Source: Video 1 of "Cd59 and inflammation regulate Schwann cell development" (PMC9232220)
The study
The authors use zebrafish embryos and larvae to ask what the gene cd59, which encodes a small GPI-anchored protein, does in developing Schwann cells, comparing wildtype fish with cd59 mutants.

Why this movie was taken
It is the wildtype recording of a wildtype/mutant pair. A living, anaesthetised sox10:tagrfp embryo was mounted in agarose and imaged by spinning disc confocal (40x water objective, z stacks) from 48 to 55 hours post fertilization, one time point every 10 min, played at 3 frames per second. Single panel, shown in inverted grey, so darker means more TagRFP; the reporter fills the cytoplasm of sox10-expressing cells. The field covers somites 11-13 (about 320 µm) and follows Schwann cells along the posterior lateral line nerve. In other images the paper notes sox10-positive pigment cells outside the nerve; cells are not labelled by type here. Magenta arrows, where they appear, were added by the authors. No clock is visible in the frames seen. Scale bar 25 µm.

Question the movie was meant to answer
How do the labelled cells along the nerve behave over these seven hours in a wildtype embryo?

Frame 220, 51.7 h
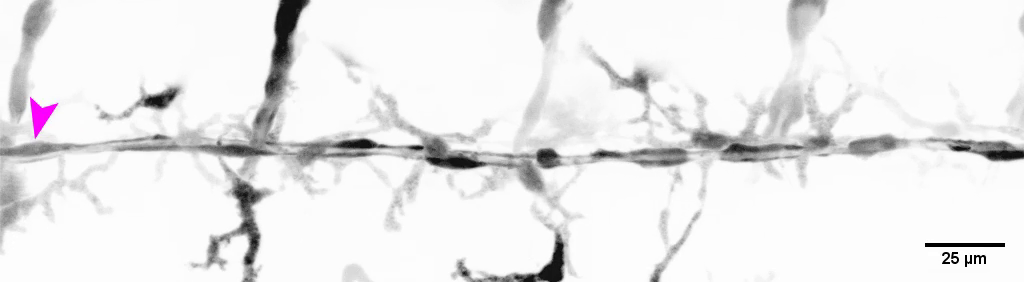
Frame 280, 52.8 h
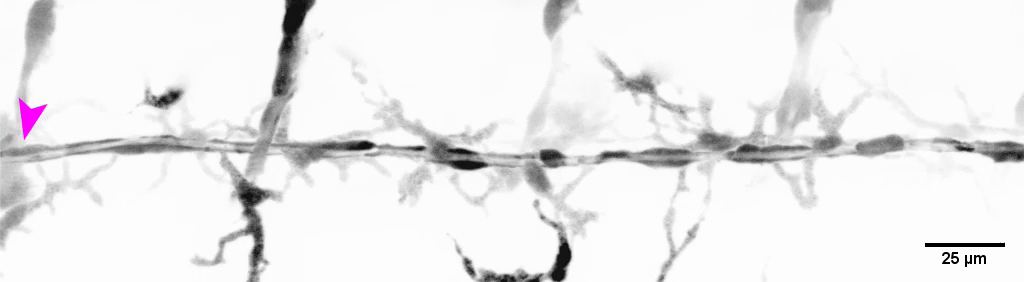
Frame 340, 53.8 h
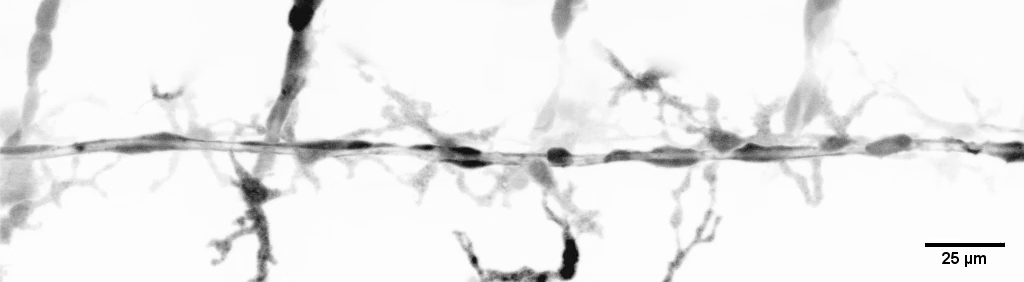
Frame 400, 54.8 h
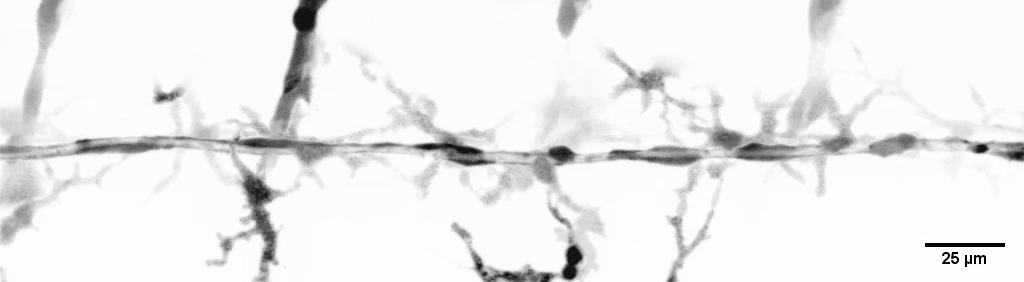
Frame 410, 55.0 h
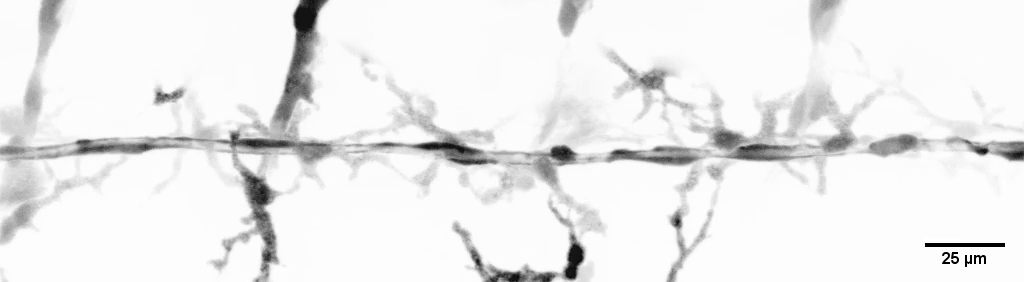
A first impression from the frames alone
Schwann somata shift anteriorly one after another, in a sequence that passes back along the chain from the dividing cell. Seen: the arrowed soma shifts toward the anterior edge at about 51.4-52.4 h and then rounds. The spindle below the column slides anteriorly from about 52.0 h, and the soma behind the column does so at about 53.6-54.8 h. All three moves go the same way, while columns and most other cells drift slowly posteriorly, so stage drift cannot explain them. Known: the original colonising migration runs anterior to posterior, so these moves go backwards. Inference: a cell leaving or dividing may free axon surface or release tension, letting the next cell move up. The notes describe pairwise gap filling but not a sequence that includes the mitotic cell. Three events in one fish could be coincidence.

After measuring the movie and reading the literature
Three neighbouring nerve glia slide headward in turn
In one normal zebrafish embryo three neighbouring glial cells on a nerve each slid about 20-40 micrometres towards the head, about an hour apart; the order is real in this one fish, but it was not seen in three other movies and cell division does not appear to start it.

The missing tests come first. Whether one cell's departure causes the next cell's move cannot be tested in these movies: there is no cell removal, and the three-cell sequence appears in one fish only, 1 of 4 movies.

Schwann cells first spread along the lateral line nerve from head to tail. By 48 hours the nerve here is covered. The first reader saw three cells in the front half move headward one after another, beginning with the one that divides.

The moves are real, in 3 of 3 named cells. After removing 11-13 um of tailward drift and straightening the nerve, the arrowed cell leaves at 51.4 h and moves about 19 um; the spindle below the column leaves at 52.2 h and moves about 35 um; the dark spindle behind it leaves at 53.3 h, moves about 38 um and reaches the second cell's old place at 54.2 h. A separate automatic measure gives the same direction and order for the second and third (half-shifts 52.3 and 53.8 h), with smaller distances because static light dilutes it; five rear control stretches shift only -4.0 to +6.2 um. A fourth cell pushes its front forward about 7 um but has no net shift.

The proposed cause fares worse. The second cell is half gone before or as the first reaches its mitotic plate, so division did not start it. The first cell's departure comes early enough, but the second slid up inside its own process rather than into the emptied stretch, and the third cell's rear was creeping before the first cell left. Two other somata within the active stretch barely move.

Other movies are mixed. In Video 3 a cell shifts forward and divides, and the cell behind slides towards its place; a daughter later moves about 20 um tailward. In Video 2 a follower stays put beside a gap, and another cell moves tailward. Of five departures followed by eye, the next soma moved forward in three and took the vacated place in two.

The likeliest account is local re-spacing of motile cells, where an open place is sometimes taken by a neighbour. Chance alignment is a serious rival: 1 in 12 to 1 in 24 for three cells, chosen after the fact. The source paper's passages and Figure 4 give division counts, not movement. Bridging of gaps after injury is known in this nerve; what is left as new is serial soma movement on an uninjured nerve, in one fish. Removing one cell and timing both neighbours in many fish would decide it.

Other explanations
1. Independent moves that happened to line up, about 35%. For: one fish, cells picked afterwards, non-movers between them, C creeping early; both-way movement elsewhere (Video 2 soma ~545 to ~595 px, about 15 um posterior; Video 3 daughter ~235 to ~300 px, about 20 um posterior). Against: order and direction of three cells agree by chance about 1 in 24, or 1 in 12 if either order counts - not strong, and post hoc.
2. Mitosis triggers a wave, about 4%. Against: timing above; in Video 3 the shift also comes before division. For: a division accompanies both cases.
3. A shared anterior-directed cue, about 4%. For: the blind tracker found net moves over 15 um only anteriorly. Against: it misses visible moves, Video 3 is biased -4 to -6 um by over-corrected drift, and posterior moves are seen by eye.
4. Drift, focus or display artefact, about 1%. Against: controls within -4.0 to +6.2 um.
5. Movers not Schwann cells, about 1%. They are bipolar spindles within the nerve, but the reporter does not prove type.

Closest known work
Nearest, opened by keyword: PMC4457030. Larval lateral line; after laser cutting, Schwann cells on both sides extend processes across a 20-50 um glial gap. Same: glia cover an open stretch. Differs: injury, process extension; main-bundle cells did not replace ablated lateral glia. Left as new: soma moves in series on an uninjured nerve, in one fish.
PMC4214607 (opened by keyword): after neurectomy distal Schwann cells become motile and extend into the gap; control distribution essentially unchanged 3-8 dpf. Differs: injury, later stage.
PMC3957165 (opened by keyword): ErbB/Nrg1-3 and Schwann cell co-migration; no anterior sequence in passages read.
PMC6083577 (opened by keyword): migrating Schwann cells filmed 30-31.5 hpf; colonising stage.
PMC9214262, PMC3367809 (abstract openings only): neural crest chain migration with leaders and followers; free migration, not stop-and-go on a colonised nerve.
PMC4181976 (abstract only): contact inhibition between glial types at the motor exit point.

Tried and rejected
Ridge search with too tight limits left the nerve, redone. Adaptive centroid tracking failed for B and jumped at 590 and 740. Blind patch tracking under-read visible moves, so its lack of posterior moves is not evidence. Half-time for cell E and D's departure window unusable. D as a fourth mover: rejected, net -0.2 um. Automatic B edges unusable. Nine searches returned regeneration, ErbB, primordium, contact inhibition or neural crest chain work; none of the titles and openings shown described serial soma shifts.

